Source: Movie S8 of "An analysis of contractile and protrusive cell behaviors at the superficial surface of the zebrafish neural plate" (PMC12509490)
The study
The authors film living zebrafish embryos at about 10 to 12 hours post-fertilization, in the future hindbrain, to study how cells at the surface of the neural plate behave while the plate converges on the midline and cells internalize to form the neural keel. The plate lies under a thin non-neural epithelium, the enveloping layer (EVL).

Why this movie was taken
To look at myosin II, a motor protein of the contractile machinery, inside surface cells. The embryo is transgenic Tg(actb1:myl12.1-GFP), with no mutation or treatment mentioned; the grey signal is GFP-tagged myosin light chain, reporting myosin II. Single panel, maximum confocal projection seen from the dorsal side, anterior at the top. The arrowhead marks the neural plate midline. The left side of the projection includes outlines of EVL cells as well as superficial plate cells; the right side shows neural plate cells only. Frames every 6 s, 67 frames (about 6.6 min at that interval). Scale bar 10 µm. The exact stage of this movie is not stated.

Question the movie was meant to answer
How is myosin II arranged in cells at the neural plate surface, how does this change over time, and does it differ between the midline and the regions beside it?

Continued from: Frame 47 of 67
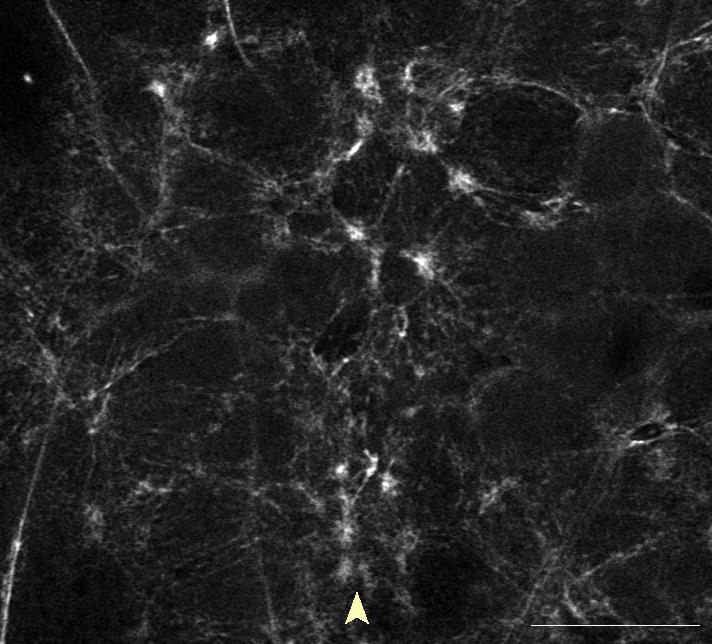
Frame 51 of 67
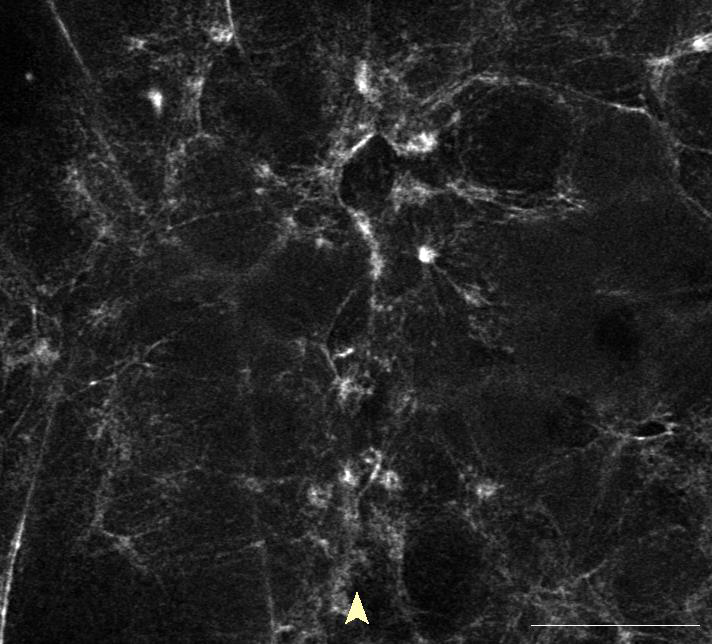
Myosin II in the cortex beside the anterior midline carries its rebuilt star through to full condensation. Within about 12 s the star tightens into a small round focus and stays compact to 24 s, while the fan of mesh around it thins to a few radiating strands. This probably reflects cortex pulled inward, although loss of filaments from the fan would look similar.

At the midline just anterior, the focus elongates and joins the strand posterior to it, forming a continuous, kinked cable by 18 s, perhaps along a cell border. The area it adjoins becomes a narrower, sharply edged oval as its dividing filament gives way to mesh on the right, so redrawn boundaries are as likely as constriction. The focus lateral to it disperses into mediolateral strands within about 12 s.

Farther posterior, a new patch gathers behind the dark gap, while the trio loosens but persists. Lateral cells still pulse: a patch on the right condenses within 12 s as the oblique bundle nearby frays. The second, more posterior lens stays open. In right lateral cells, mesh gives way to smooth interior and a round, myosin-free shadow, probably a nucleus; with the inner EVL borders fading too, the plane sampled is probably deeper.

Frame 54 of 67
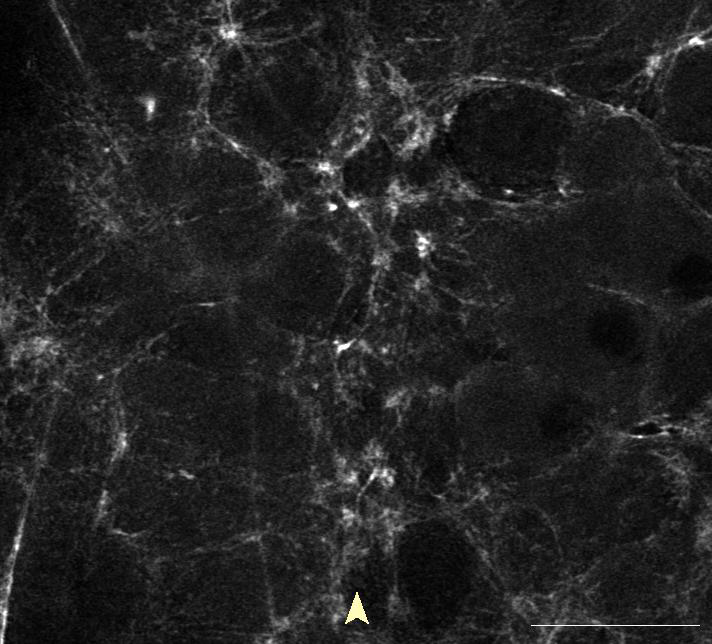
Myosin II beside the anterior midline begins to release: the compact star holds for about 6 s, then breaks into grainy fragments with loose strands around it, without drifting away. The fragments mark the same site that condensed before, supporting local reactivation. The kinked midline cable thins over the same 18 s, leaving small foci along it, so it too was brief. The oval at its anterior end becomes smaller as its bright edge loosens and mesh fills its margins; cortical refilling is as likely as surface constriction.

Lateral cells build ordered structures instead. On the left, a faint strand grows within about 12 s into an oblique cable running from a vertex toward the midline cluster, probably along a cell border, though EVL may contribute. A focus anterior to it becomes a star. On the right, the frayed mediolateral strands tighten along the posterior edge of the large clear domain, already bounded anteriorly by an arc, consistent with filaments bundling under tension.

Farther posterior, the trio loosens into mesh and the patch behind the dark gap disperses.

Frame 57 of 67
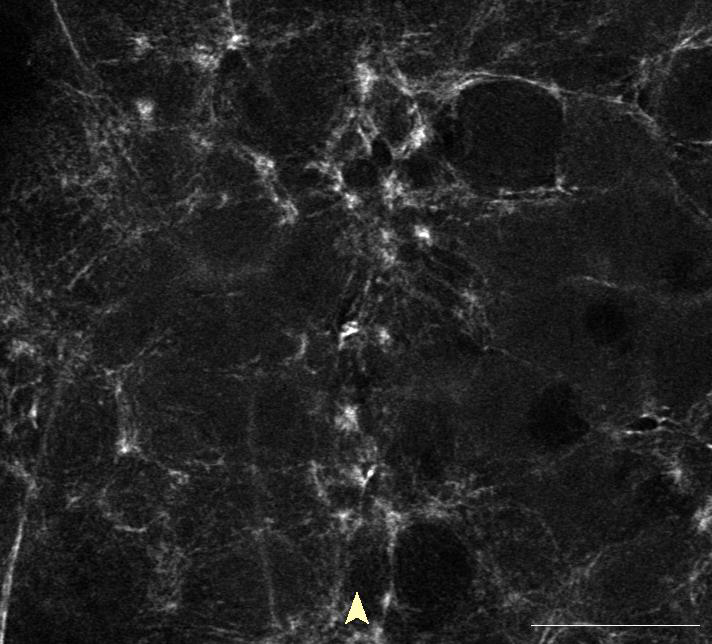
Myosin II beside the anterior midline re-condenses before its release is complete. The grainy fragments draw into a small cluster within 6 s and a compact focus by 12 s, still at the same site, as expected if local activation resumes before the filaments have dispersed.

Just anterior, the midline foci disperse within 6 s and myosin reappears as a curved strand along the oval's left edge. The oval shrinks to a small round gap beside a second one, so mesh partitioning its space is as likely as surface constriction. The kinked cable dissolves into mesh.

On the left, the oblique cable loses its vertex end while its midline end thickens into two linked patches. On the right, a thin side strand joins the arc to a strengthened posterior cable, almost enclosing the clear domain, probably by bundling along its edge.

Farther posterior, a fresh midline focus condenses within about 12 s, while a cable brightens along a neighbouring dark domain.

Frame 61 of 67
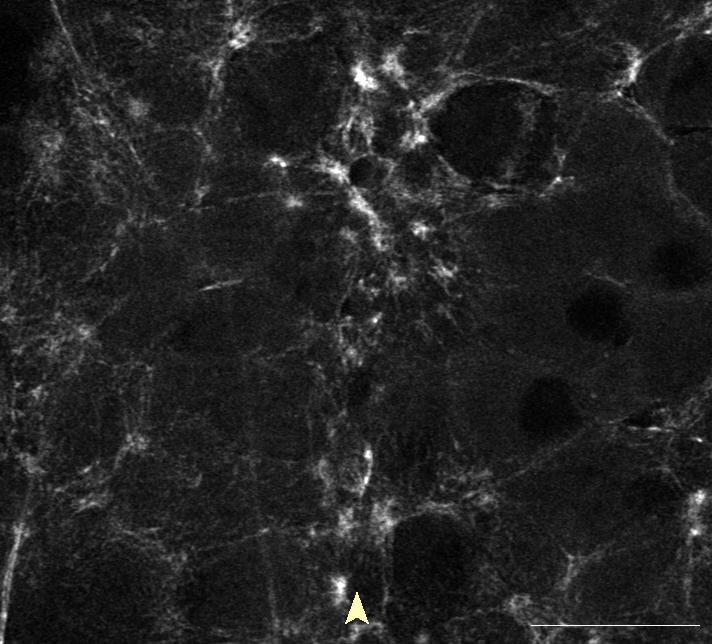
Myosin II at the anterior midline now joins separate patches into one cable. Over about 18 s, the patches left of the small round gap merge with a strand posterior to them into a thick diagonal band. Aligned cortical filaments or a strengthened cell border could explain this. The gap stays open as the one beside it fills in, while the recurrent focus lateral to the band loosens but persists. Posterior to that focus, the long fanning filaments give way to small scattered foci.

On the left, the two linked patches separate: the anterior one tightens to a point within 12 s, then splits, as the other fades. On the right, the large clear domain's side strand frays and mesh appears inside it by 18 s, probably new myosin assembly on a cell's cortex. A lateral vertex nearby brightens.

Right lateral cells are also converging beneath the EVL: two round shadows, probably their nuclei, shift about 0.5 µm medially in 24 s, and forward as well, while an overlying EVL border moves much less. Farther posterior, the fresh midline focus disperses within 18 to 24 s, the cable by the dark domain thins, and another focus condenses near the midline. The outermost EVL border persists, but inner ones have nearly faded, probably because the plane is deeper.

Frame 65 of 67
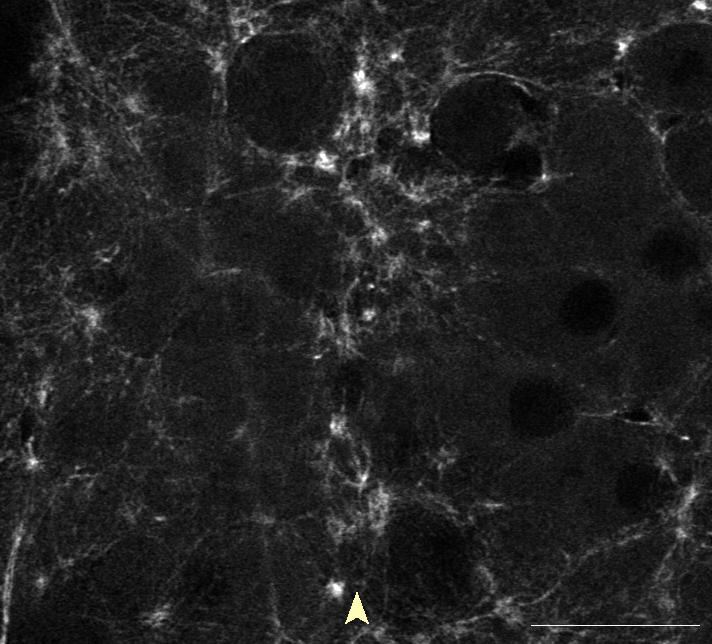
Myosin II at the anterior midline takes its diagonal cable apart almost as fast as it built it. The cable holds for about 6 s, breaks into two foci by 12 s, and is a thin, frayed strand by 24 s. Just lateral to it, two linked patches brighten for about 18 s, then the outer one fades while the medial one stays compact, again showing local, unsynchronized control.

In the right clear domain, mesh sharpens into a curved band by 6 to 12 s, capping a rounded body, and the narrow space between the band and the neighbouring cell darkens, most of all at its posterior corner. The band does not sweep outward, and the neighbour's straight edge stays in place relative to it. This looks like one cell surface drawing away from its neighbour and opening a gap, either by contraction of the band or by retraction of a bleb, but a focal shift may contribute. On the left, another round clear domain gains a sharp rim; a focal shift may contribute there too, since other dark domains sharpen and the anterior EVL border blurs.

Farther posterior, midline strands form a lens-shaped loop. On the right, a star gives way to a long oblique cable, perhaps along a cell border.

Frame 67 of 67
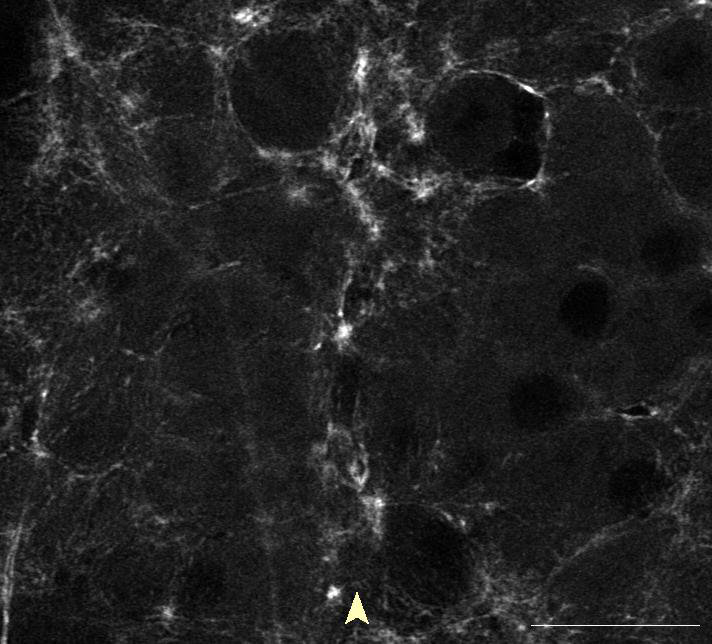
Myosin II at the anterior midline rebuilds the diagonal cable within about 6 s and keeps it to 12 s. Just posterior, loose strands condense over the same 12 s into a bright focus tied to a fine anterior cable, probably by local assembly plus inward pulling. The left clear domain's posterior rim smooths into a band as the focus at its medial end weakens.

On the right, the curved mesh dissolves within 6 s, and two dark pockets merge beside the rounded body, with myosin brightening at the outer corners and along the neighbour's edge. The merged space has angular corners and no signal of its own, so it is probably a fluid gap beside a rounded bleb or cell; its darkness alone cannot show this, because nuclei nearby are almost as dark.

Across the movie, midline cortex cycles locally and out of step and carries the densest foci, while lateral cells more often form cables and arcs, though they pulse too. The outermost EVL border is still visible, but inner ones have faded as nuclei came into view, so the plane sampled is probably deeper than at the start. Whether these pulses shrink cell surfaces remains unproven without a membrane marker.

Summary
Myosin II pulls on cortical actin, so where it assembles and how long it stays determine whether it produces a brief local pull or lasting tension. Here most assemblies last only seconds to tens of seconds. In the anterior cluster, loose mesh gathers into a compact focus within the first 24 s, and neighbouring patches then cycle out of step. A rim around a clear domain forms at 144 s, closes at 162 s and opens by 180 s; meanwhile the domain narrows mediolaterally from about 5 to 4 µm and stays near that width. A posterior collar narrows a gap from about 2.2 to 1.5 µm by 222 s and comes apart by 240 s, yet the gap stays narrow and lengthens along the midline. Beside the anterior midline, one site condenses at about 300 s, fragments by 318 s and re-condenses by 336 s. By 396 s, myosin forms an interrupted line along the midline, while much lateral mesh has faded.

Beneath the EVL the plate is converging: over the last 2 min, nuclei in right lateral cells shift about 1.2 µm per min toward the midline, while an overlying EVL border moves far less. Inner EVL borders fade from about 240 s and these nuclei come into view, so the sampled layer probably shifted deeper, and slow trends are less secure than rapid pulses.

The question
The movie answers much of this. Myosin II forms cortical mesh, foci, rings and cables, and these remodel within 6 to 24 s (frames 1–5, 25–31, 38–41 and 51–57). The midline does differ, mainly in amount: on the side free of EVL signal, foci are already about 2.3 times denser at the midline than laterally in frames 1–19, and about 2.7 times in frames 20–38, mostly before the EVL borders fade. Earlier live imaging and phospho-myosin staining also place myosin at the dorsal surface, with live imaging showing medial enrichment (PMC6372647). Turnover differs little: patches about 1.5 µm wide lose half their correlation in roughly 10 s in both places. Lateral cells more often carry long bundles and arcs (frames 1, 22 and 38), some of which last over a minute. The later rise of the midline difference is less secure because of the depth change. Without a membrane marker, the movie cannot separate cortical from junctional myosin reliably, or show that pulses shrink cell surfaces.

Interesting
First, the focus beside the anterior midline re-forms at nearly one site (frames 47–57), possibly because local Rho activation recurs. I am fairly confident of the recurrence, not its cause. Imaging a Rho sensor with myosin and a membrane marker, then inhibiting Rho kinase, would test this.

Second, myosin-edged dark spaces open and close between lateral cells (frames 15, 22, 38, 51 and 67), and twice a strip of mesh appears and dissolves just as a space opens (frames 10–16 and 60–67). They may be fluid gaps where a cell surface or bleb pulls away from its neighbour. My confidence is moderate, because nuclei look as dark and depth changes; extracellular dye with a membrane label would distinguish gaps from vacuoles or blebs.

Third, both spaces I could measure narrowed mediolaterally rather than along the midline, and kept that shape after their myosin rings came apart (frames 24–31 and 34–41). This could be the short-term form of the mediolaterally biased constriction reported for medial cells (PMC6372647), held by neighbouring tissue instead of the ring itself. My confidence is low with two cases and no membrane label; measuring many medial and lateral cell surfaces against their myosin pulses would test it.

